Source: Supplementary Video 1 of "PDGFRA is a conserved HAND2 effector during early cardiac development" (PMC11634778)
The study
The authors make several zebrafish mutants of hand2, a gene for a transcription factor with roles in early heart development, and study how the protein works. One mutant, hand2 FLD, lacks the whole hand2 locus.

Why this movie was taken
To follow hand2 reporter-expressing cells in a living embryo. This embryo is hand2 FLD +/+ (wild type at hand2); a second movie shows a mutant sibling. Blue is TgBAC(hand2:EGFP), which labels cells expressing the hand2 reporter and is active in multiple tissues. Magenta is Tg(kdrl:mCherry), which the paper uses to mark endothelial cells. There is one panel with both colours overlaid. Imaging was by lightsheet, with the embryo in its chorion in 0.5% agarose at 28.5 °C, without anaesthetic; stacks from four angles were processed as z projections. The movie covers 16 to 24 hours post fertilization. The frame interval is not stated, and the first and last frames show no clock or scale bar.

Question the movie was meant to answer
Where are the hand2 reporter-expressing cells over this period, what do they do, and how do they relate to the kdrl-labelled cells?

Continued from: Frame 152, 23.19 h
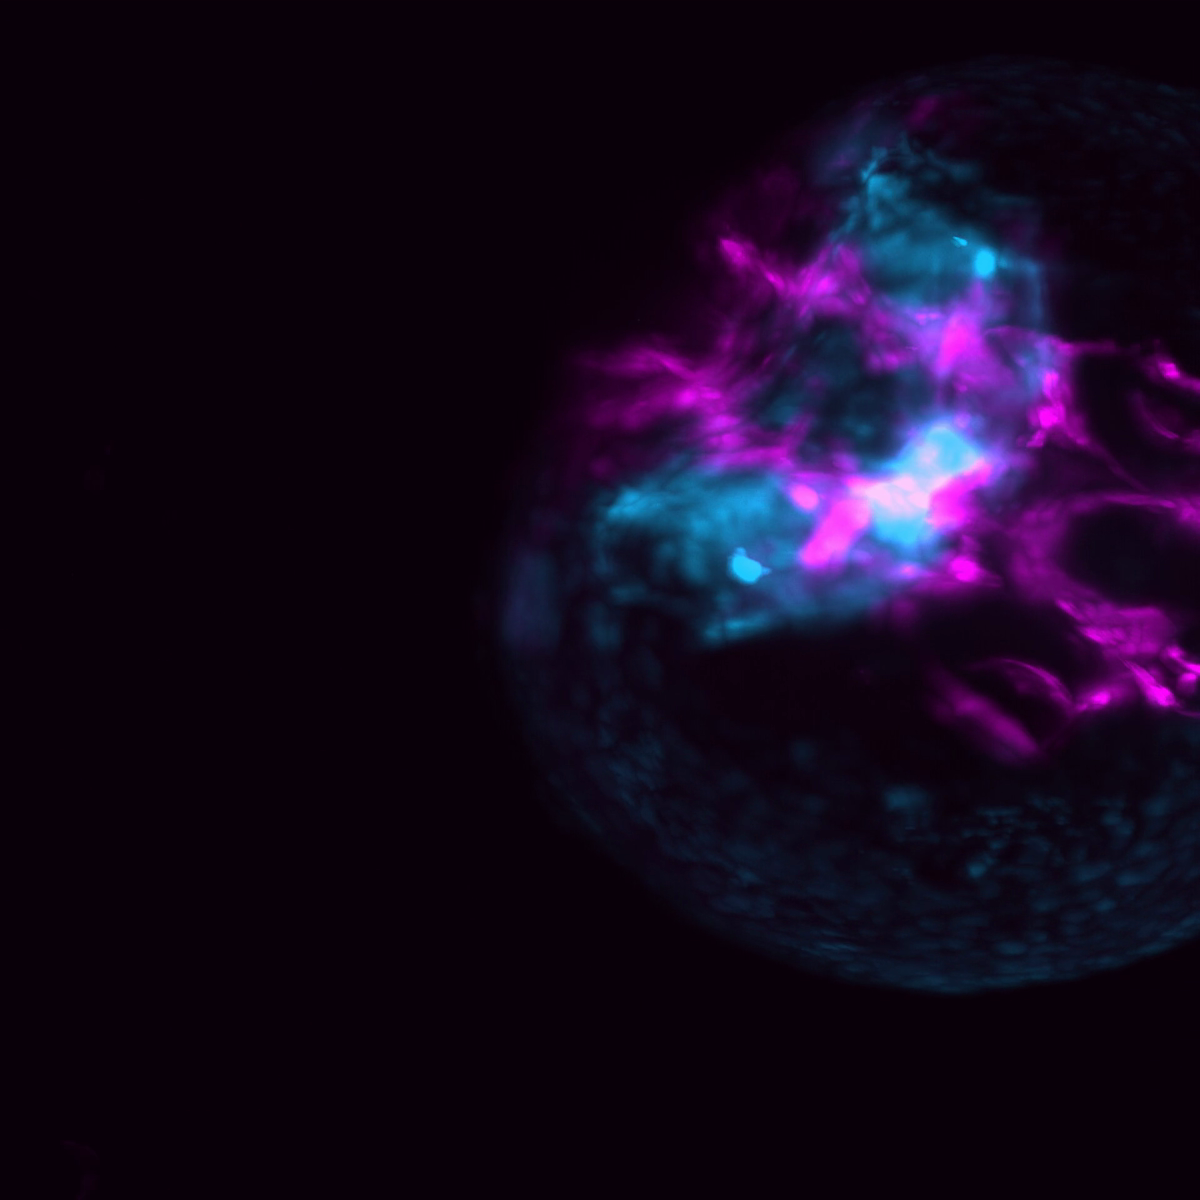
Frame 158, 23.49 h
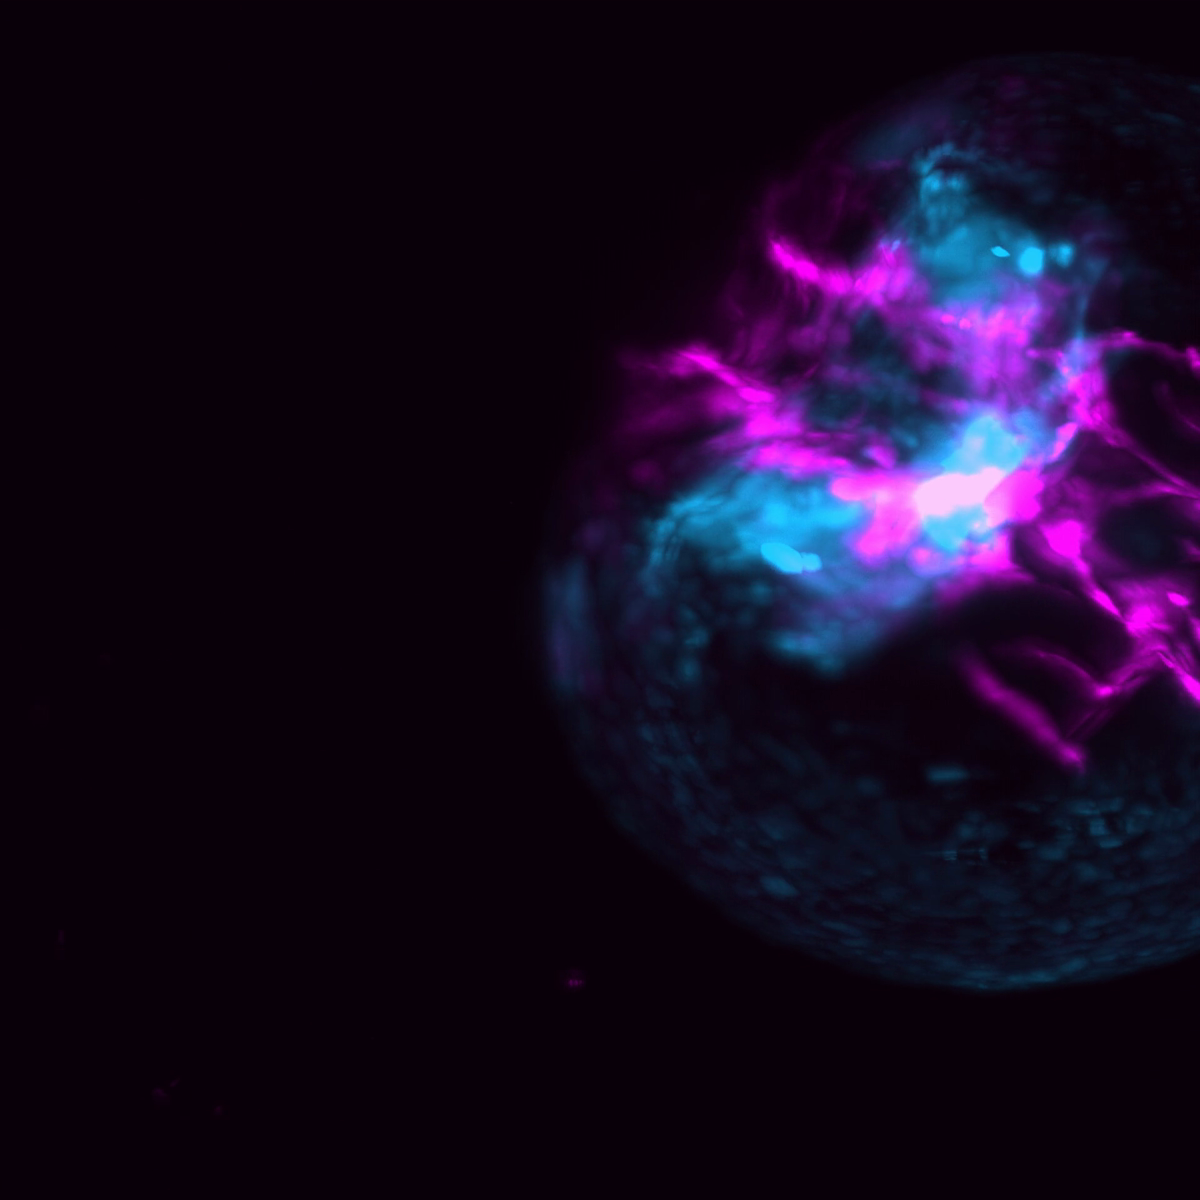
Endocardial precursors are probably becoming the core of the forming heart tube, with myocardial precursors packed around them. The kdrl:mCherry overlap zone within the hand2 reporter-expressing bar lengthens along the bar's axis, mostly by about 22 hpf, leaving mCherry-poor EGFP on both flanks. This sandwich is what an inner strand inside a myocardial sleeve would look like, though stacking in projection could mimic it. The outer limb then shortens and broadens into the core, perhaps by cell packing or rotation; no lumen or clear tube elongation is visible.

A thin endothelial strand links the bar's far end to a node of the head-ward plexus from about 22.1 hpf, and another node nearby brightens and connects to cords. These may prefigure connections between the heart and the cranial vessels, but inflow and outflow cannot be told apart.

The second endothelial cluster grows more diffuse, while the lateral hand2 sheets stay outside the bar and one margin loosens. This is about 21.7 to 22.5 hpf.

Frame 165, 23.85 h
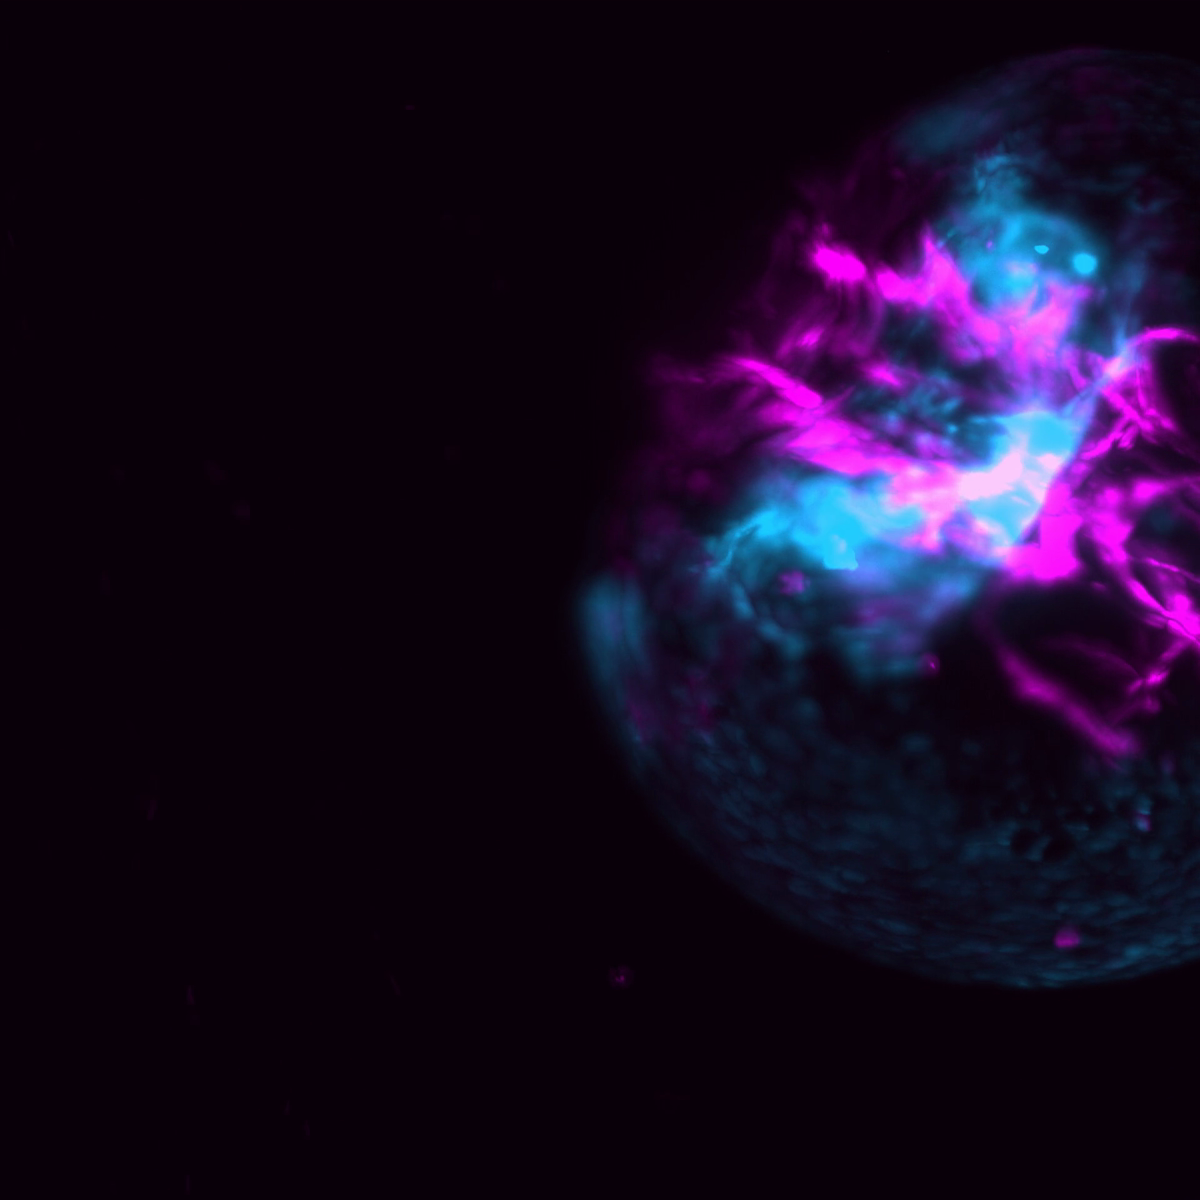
Myocardial and endocardial precursors probably continue to pack and interleave in the forming heart tube, while endothelial cells thicken at its head-ward border. The kdrl:mCherry-rich core changes from a compact oval to a longer, irregular streak, with hand2 reporter-positive tissue clearer around it by about 23.3 hpf. This still allows an endocardial strand inside a myocardial sleeve, but the ragged overlap makes my neat "sandwich" less certain. Depth stacking remains possible, and no lumen or clear tube elongation is visible.

From about 22.8 hpf, a straight boundary sharpens between the EGFP-positive bar and the cranial plexus. It could be a taut epithelial edge, although view fusion might exaggerate it. Endothelial cells collect at one end into a dense mass by this frame, perhaps an early heart–vessel connection; inflow or outflow remains unresolved.

One lateral hand2 sheet brightens and nearly joins the bar, while its focus blends in. Isolated mCherry-positive spots near that sheet and over the yolk may be primitive macrophages or debris. This is about 22.5 to 23.6 hpf.

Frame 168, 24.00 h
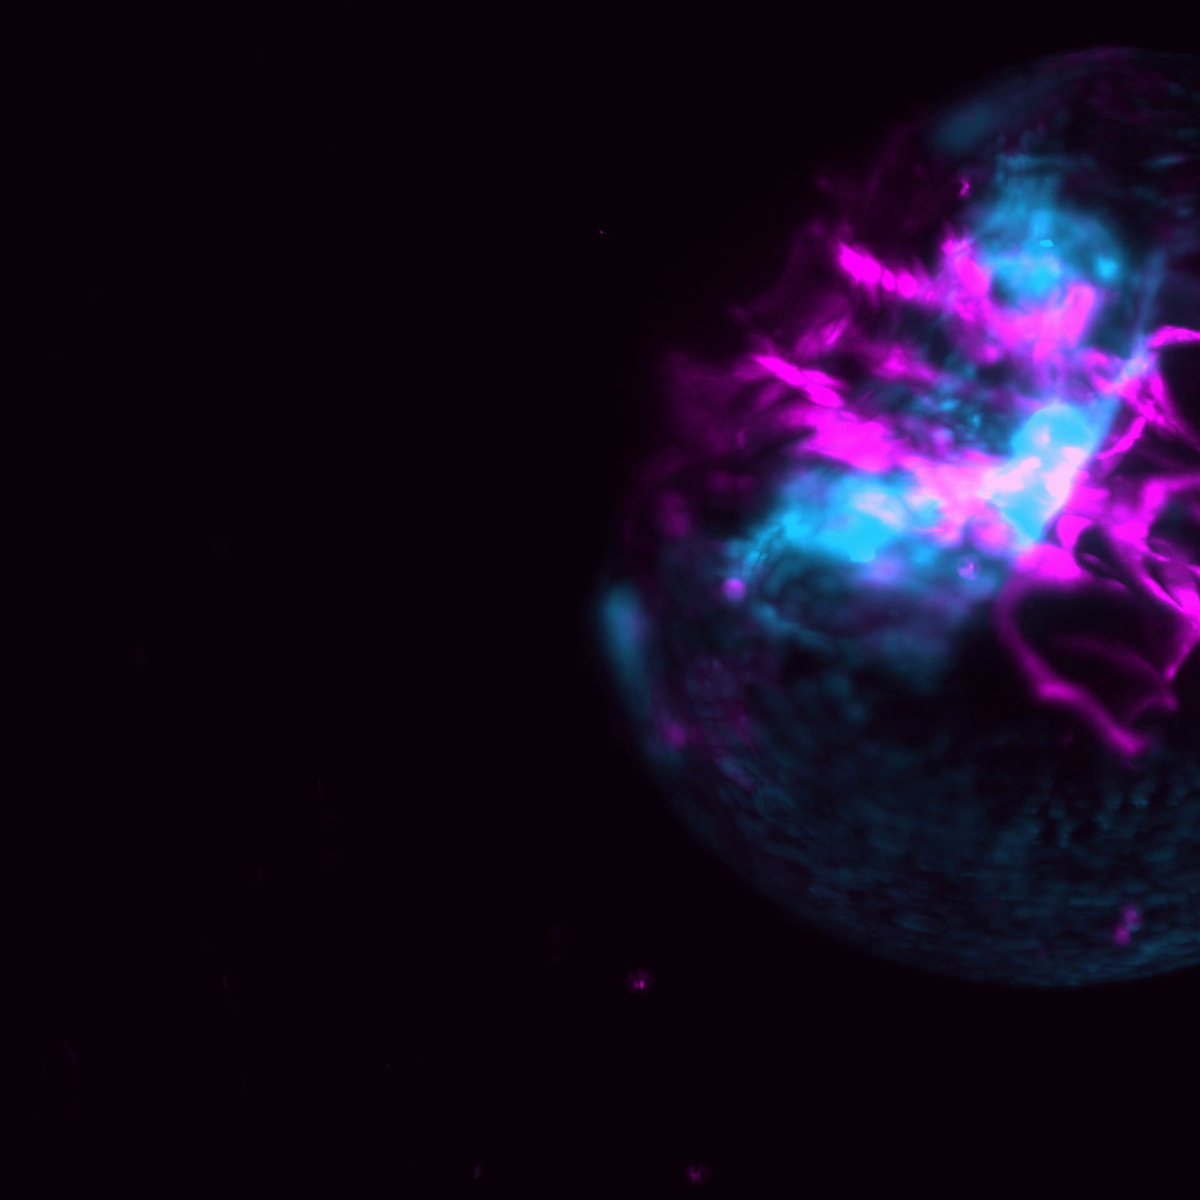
Endothelial cells at the head-ward edge of the forming heart are probably linking the endocardium to the vessels just as circulation is due to begin. The kdrl:mCherry-rich core now reaches the straight border of the hand2 reporter-expressing bar, closely facing the endothelial mass outside. That mass opens into smooth loops around cell-poor spaces, and a continuous cord joins it to the strand along the yolk side of the head. This could be a first aortic arch at the outflow end or a vein approaching the inflow end, but projection cannot prove a junction, a lumen or flow. The link was faintly present before, so sharper focus contributes.

One rounded mCherry-positive cell travels outward across the lateral hand2 sheet, against the embryo's drift, which favours a migrating primitive macrophage over debris.

By about 24 hpf, hand2 cells from both sides form a central bar around or over likely endocardium, while large lateral populations remain outside. The bar is still short, with no clear tube elongation, although other zebrafish work has the tube already elongating to the left by this age (PMC10560569); foreshortening in this view could hide it.

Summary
The movie shows one wild-type course from about 16 to 24 hpf in three matching passes of 56 frames: EGFP alone (ending at label 18.33 h), kdrl:mCherry alone (18.38–21.16 h), then both (21.22–24.00 h). Ages below assume each pass spans 16 to 24 h evenly, about 8.7 min per frame. The head lies on the side of the sprouting endothelial plexus, judging from vessel anatomy and the sibling movie.

Left and right hand2 reporter-expressing sheets start apart. They approach the midline and first bridge near 18 hpf, leaving a head-facing notch that closes mostly between about 20.5 and 21.7 hpf. This matches the known order of cardiac fusion, posterior ends first (PMC5374395). The bridge compacts into an oblique bar, probably the cardiac cone, while extensive lateral populations stay outside. Meanwhile, endothelial clusters align into cords and then a branching cranial plexus, probably including the primitive internal carotid arteries and vessels around the eyes. Some endothelial cells lie between the sheets before the bridge is clear, and mCherry later overlaps the bar as a core, probably endocardium within myocardium. By 24 hpf, endothelial cords closely face the head-ward side of the bar; whether inflow or outflow is unresolved. Clear tube elongation, a lumen and flow are not visible.

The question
The movie answers it partly. It clearly locates the hand2 reporter-expressing cells: bilateral sheets (16.00 and 21.22 h labels), midline contact (from about 16.2 and 21.8 h), then a central bar with persistent lateral tissue (22.84 and 24.00 h).

kdrl-labelled cells begin mostly head-ward of the sheets, occupy the space between them before the bridge is clear, and later flank and overlap the bar. The head-ward plexus stays largely EGFP-free.

In the mutant sibling's movie the two hand2 reporter populations stay apart to the end while a vascular network still forms, so midline assembly is what differs most visibly. These are single embryos, so they do not measure how consistent that is. Overlap in projection cannot separate enclosure from stacking or co-expression. Saturation, embryo rotation and the inferred clock limit tracking, fates and rates.

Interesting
1. Endothelial cells reach the meeting zone before the myocardial bridge is clear, and one cluster joins the bar far more than the other. Endocardium might enter asymmetrically, linked to the known leftward movement after 20 hpf (PMC10560569), but left and right cannot be assigned in this view. Confidence is moderate for the order, low for the asymmetry. Photoconverting each side's endothelial cells and reconstructing depth would test this.

2. Scattered hand2 reporter-expressing cells lie trunk-ward of the bar, between the sheets (18.33, 22.84 and 24.00 h). They could be medial hand2 cells moving in to line the gut (PMC8967825), pharyngeal mesenchyme or late-joining heart precursors. Confidence is moderate that they are separate, low on identity. Lineage tracing with gut, neural crest and myocardial markers would distinguish these.

3. A rounded kdrl:mCherry-positive cell moves outward across a lateral sheet late on, perhaps a primitive macrophage retaining mCherry from a kdrl-expressing progenitor. Confidence is moderate for migration, low for identity. An mpeg1 or spi1b reporter, or spi1b knockdown, would test it.

